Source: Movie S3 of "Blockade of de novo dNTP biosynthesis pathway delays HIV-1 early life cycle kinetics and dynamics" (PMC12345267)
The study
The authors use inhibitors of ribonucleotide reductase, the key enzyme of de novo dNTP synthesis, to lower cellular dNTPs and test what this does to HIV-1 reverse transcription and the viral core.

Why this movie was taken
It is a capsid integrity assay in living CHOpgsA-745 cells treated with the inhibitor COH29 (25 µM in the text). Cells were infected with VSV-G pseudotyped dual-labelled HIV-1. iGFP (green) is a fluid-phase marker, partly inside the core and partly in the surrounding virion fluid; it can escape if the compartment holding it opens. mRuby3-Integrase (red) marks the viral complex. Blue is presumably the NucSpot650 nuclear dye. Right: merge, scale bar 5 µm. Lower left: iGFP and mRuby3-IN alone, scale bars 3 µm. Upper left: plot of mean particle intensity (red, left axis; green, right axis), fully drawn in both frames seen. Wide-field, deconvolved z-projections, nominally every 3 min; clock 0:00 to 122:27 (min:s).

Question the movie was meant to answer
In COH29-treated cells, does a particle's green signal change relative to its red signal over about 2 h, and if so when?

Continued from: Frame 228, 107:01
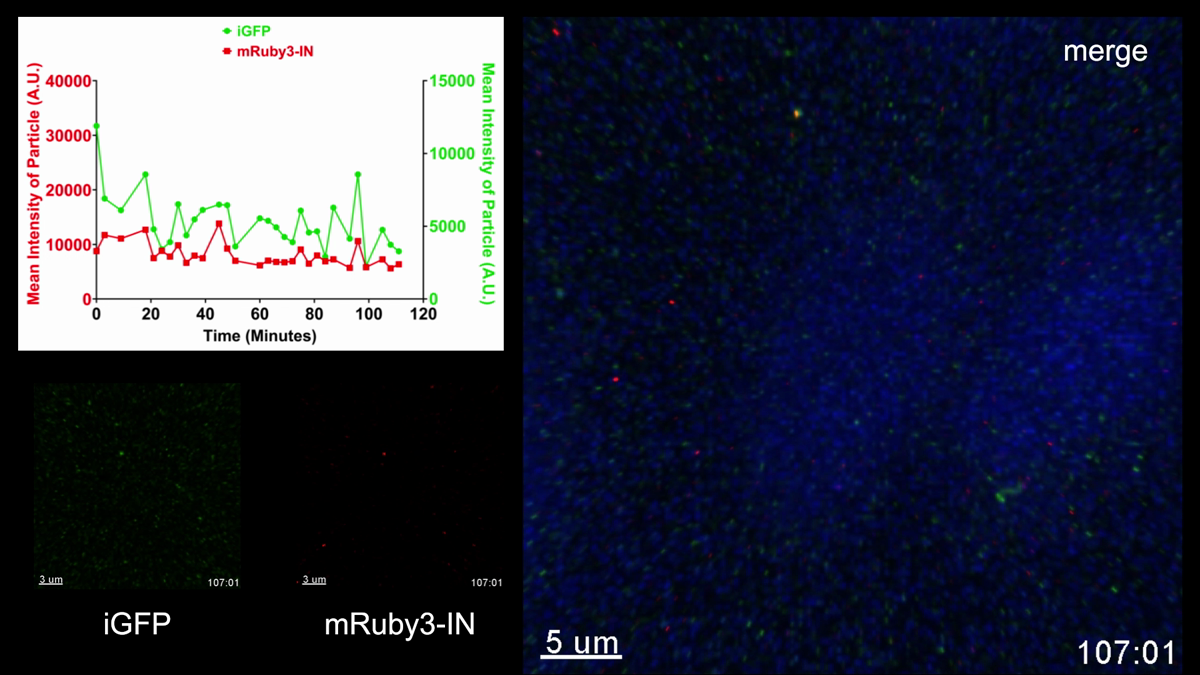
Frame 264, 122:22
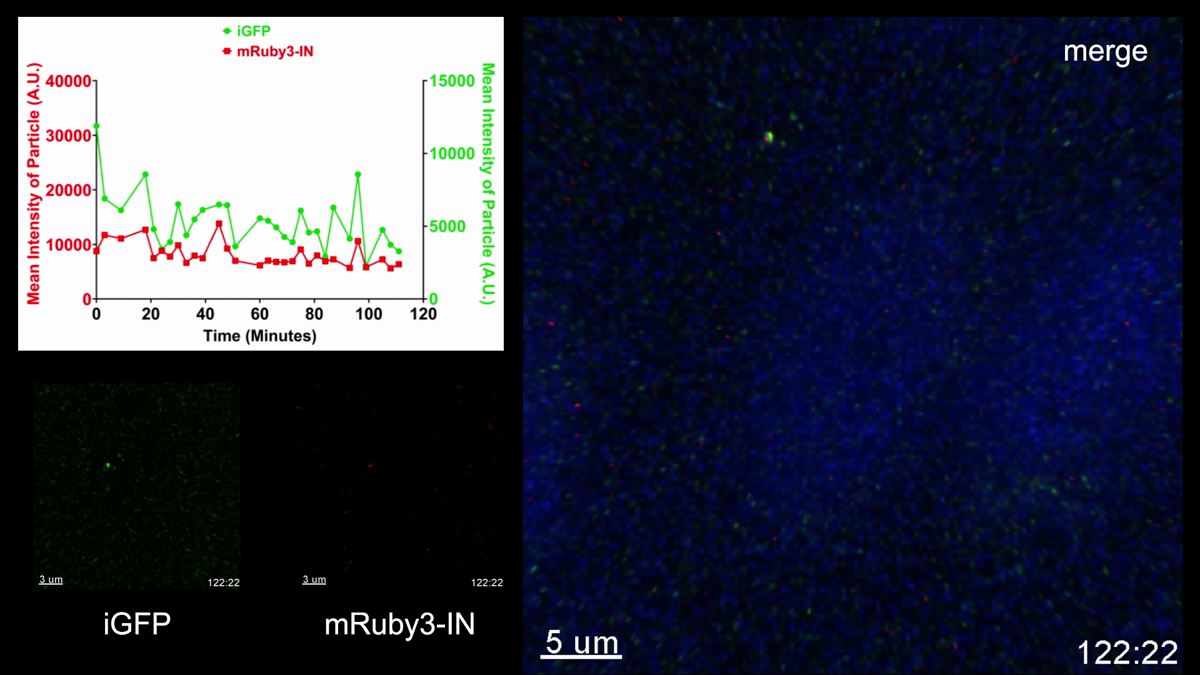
The dual-labelled virus complex still holds iGFP at 122:22, so in this cell I see no core opening over about two hours. Both labels are clear at 110:04. The balance then shifts toward mRuby3-IN by 116:17, both nearly vanish at 119:20, and iGFP returns while mRuby3-IN stays weak, the reverse of what opening would produce. The reappearing particle lies within about 1 µm of its 116:17 position, so it is probably the same one.

With the one-interval offset, the plot's final iGFP decline (about 4,800 to 3,400) covers 110:04 to 116:17, and the trace ends before the return. That decline is therefore not established leakage.

The only drop never fully regained is the first, by 5:33, probably fusion. A core staying closed afterwards fits COH29 starving reverse transcription: in the study's untreated movie, a dual-labelled complex loses nearly all its iGFP by about 40 min and keeps mRuby3-IN. But an unfused virion in an endosome, or an incompletely matured one, remains possible, and a single particle on each side is not a test.

The complex still shuttles in 1–2 µm steps outside the nuclei.

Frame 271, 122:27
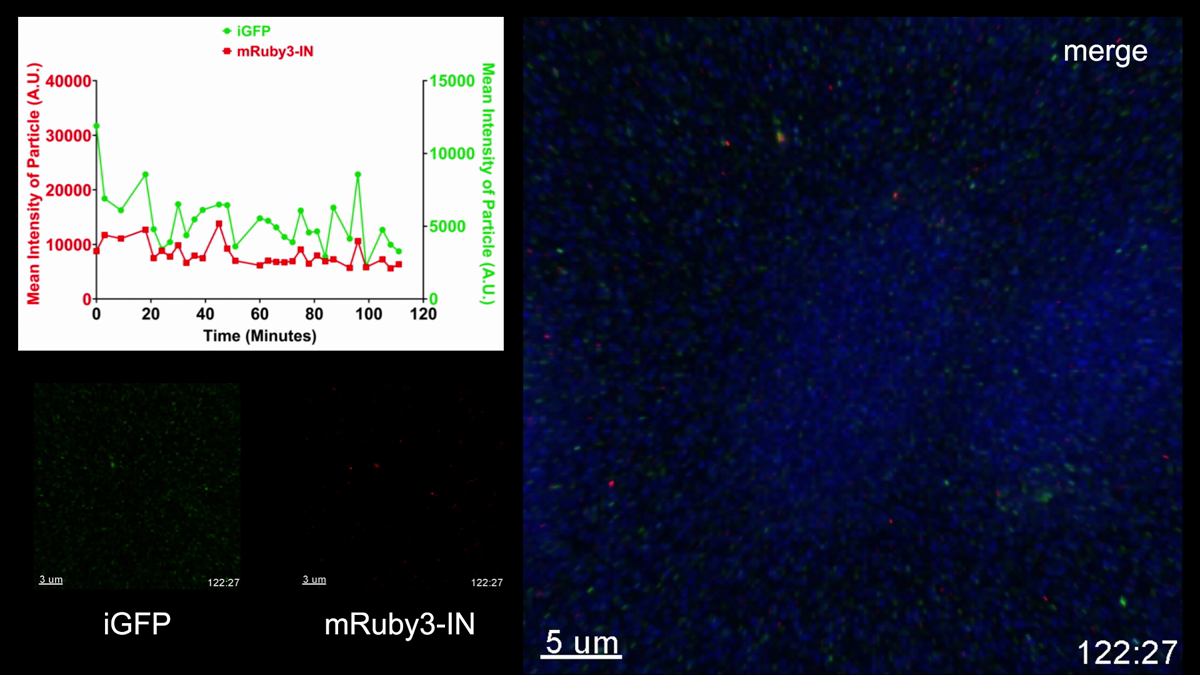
The dual-labelled virus complex ends the movie with both labels, so the core or virion probably still holds some iGFP. Its iGFP is about half as bright as at 122:22, while mRuby3-IN is weak and little changed. The on-screen clock puts these images only 5 s apart, but the study's hydroxyurea movie ends with a similarly short step, and both movies start with a long one. The stamp is therefore probably wrong and the real gap about 3 min. A halved iGFP is within the earlier dips, all of which reversed, but nothing follows to show whether this one would.

The complex moves about 0.7 µm, staying outside the nuclei. Nearby mRuby3-IN-only spots, about as bright, were not there at 122:22, so they are probably background rather than opened cores.

The plot's last point is the 116:17 image and cannot test this last change. This particle therefore shows an early, incomplete iGFP drop, probably fusion, then no established core opening. That fits capsid stability under COH29, but retention in an endosome or incomplete maturation remains possible, and one particle cannot show that the drug caused it.

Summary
HIV-1 delivers its genome inside a capsid, where reverse transcriptase uses dNTPs from the cell; growing DNA is thought to help open the core. COH29 should starve that step. Fusion should release the virion's fluid-phase iGFP, and core opening the trapped remainder, while mRuby3-IN stays.

At 0:00 one virus particle carries both labels. By 5:33 it has lost much of its iGFP but not its mRuby3-IN, probably through fusion. It matches the plotted particle image by image: iGFP falls from about 12,000 to 7,000 while mRuby3-IN rises. It then travels about 7 µm to within 2 µm of the upper nucleus by 23:59, pauses there, and from about 40 min drifts outward, spending the rest of the movie roughly 4–8 µm from the nuclear edge without visible nuclear entry. Its iGFP dips at 27:02–30:08, 54:42, 88:33 and 103:56 but returns each time, so no core opening is established. At 122:27 both labels remain detectable, though weakly. Whether it is a cytoplasmic core, a virion in an endosome or an incompletely matured particle is unresolved.

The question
Yes, early: iGFP falls relative to mRuby3-IN between 0:00 and 5:33. The plot counts images at 3 min each, so its 3-min point is the 5:33 image and its last, 111 min, is 116:17. The iGFP to mRuby3-IN values start at a ratio near 1.3 and then fluctuate between about 0.4 and 0.9 with no downward trend; both labels fade somewhat together. iGFP returns as high as 8,600 at 20:54 and 100:50. The low-iGFP image at 88:33 looks like opening, but iGFP returns by 91:37; 122:22 and 122:27 still show both labels.

For comparison, in the study's untreated movie a dual-labelled complex loses nearly all its iGFP by about 40 min and does not regain it, while the hydroxyurea movie shows a drop at 12–15 min and then a retained remainder, as here.

The movie answers partly. The early change is fairly clear, though it rests on a single starting image; the absence of later opening is probable, because detection is noisy and the late signal is weak. One particle per treatment cannot show a COH29 effect.

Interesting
1. The dual-labelled complex makes a directed run toward a nucleus, pauses, then moves away and back in steps of up to 3.7 µm while that nucleus barely moves. This could be two-way microtubule transport of a core or an endosome. Moderately sure of the movement, unsure of the carrier. Test: nocodazole or dynein inhibition, with endosome and microtubule markers.

2. iGFP often dips and recovers, sometimes with mRuby3-IN clear, as at 88:33, and sometimes with both fading, as at 94:43. Because the two labels largely rise and fall together, focus noise is likeliest; changing acidity around an unfused virion is possible. Low confidence in biology. Test: bafilomycin, a fusion inhibitor, a pH-insensitive fluid marker and faster z-stacks.

3. The iGFP left after the first drop averages over two fifths of its starting value in the plot, less if background is included in it. It may be core-trapped, or iGFP still joined to Gag in an incompletely matured virion, which other work found to remain after partial release (PMC3739801). Unsure which. Test: a membrane marker to time fusion, and virions made with a protease inhibitor as an immature reference.

4. Particles with iGFP but no obvious mRuby3-IN move near the lower nucleus; one signal, compact at 57:48, is a hazy patch by 70:07 and still at 88:33 and 122:27. They may be virions lacking labelled integrase, gathering in endosomes, though focal drift, which also softens the nuclei, could blur them. Moderately sure they persist, unsure why. Test: stain for capsid and late-endosome markers.

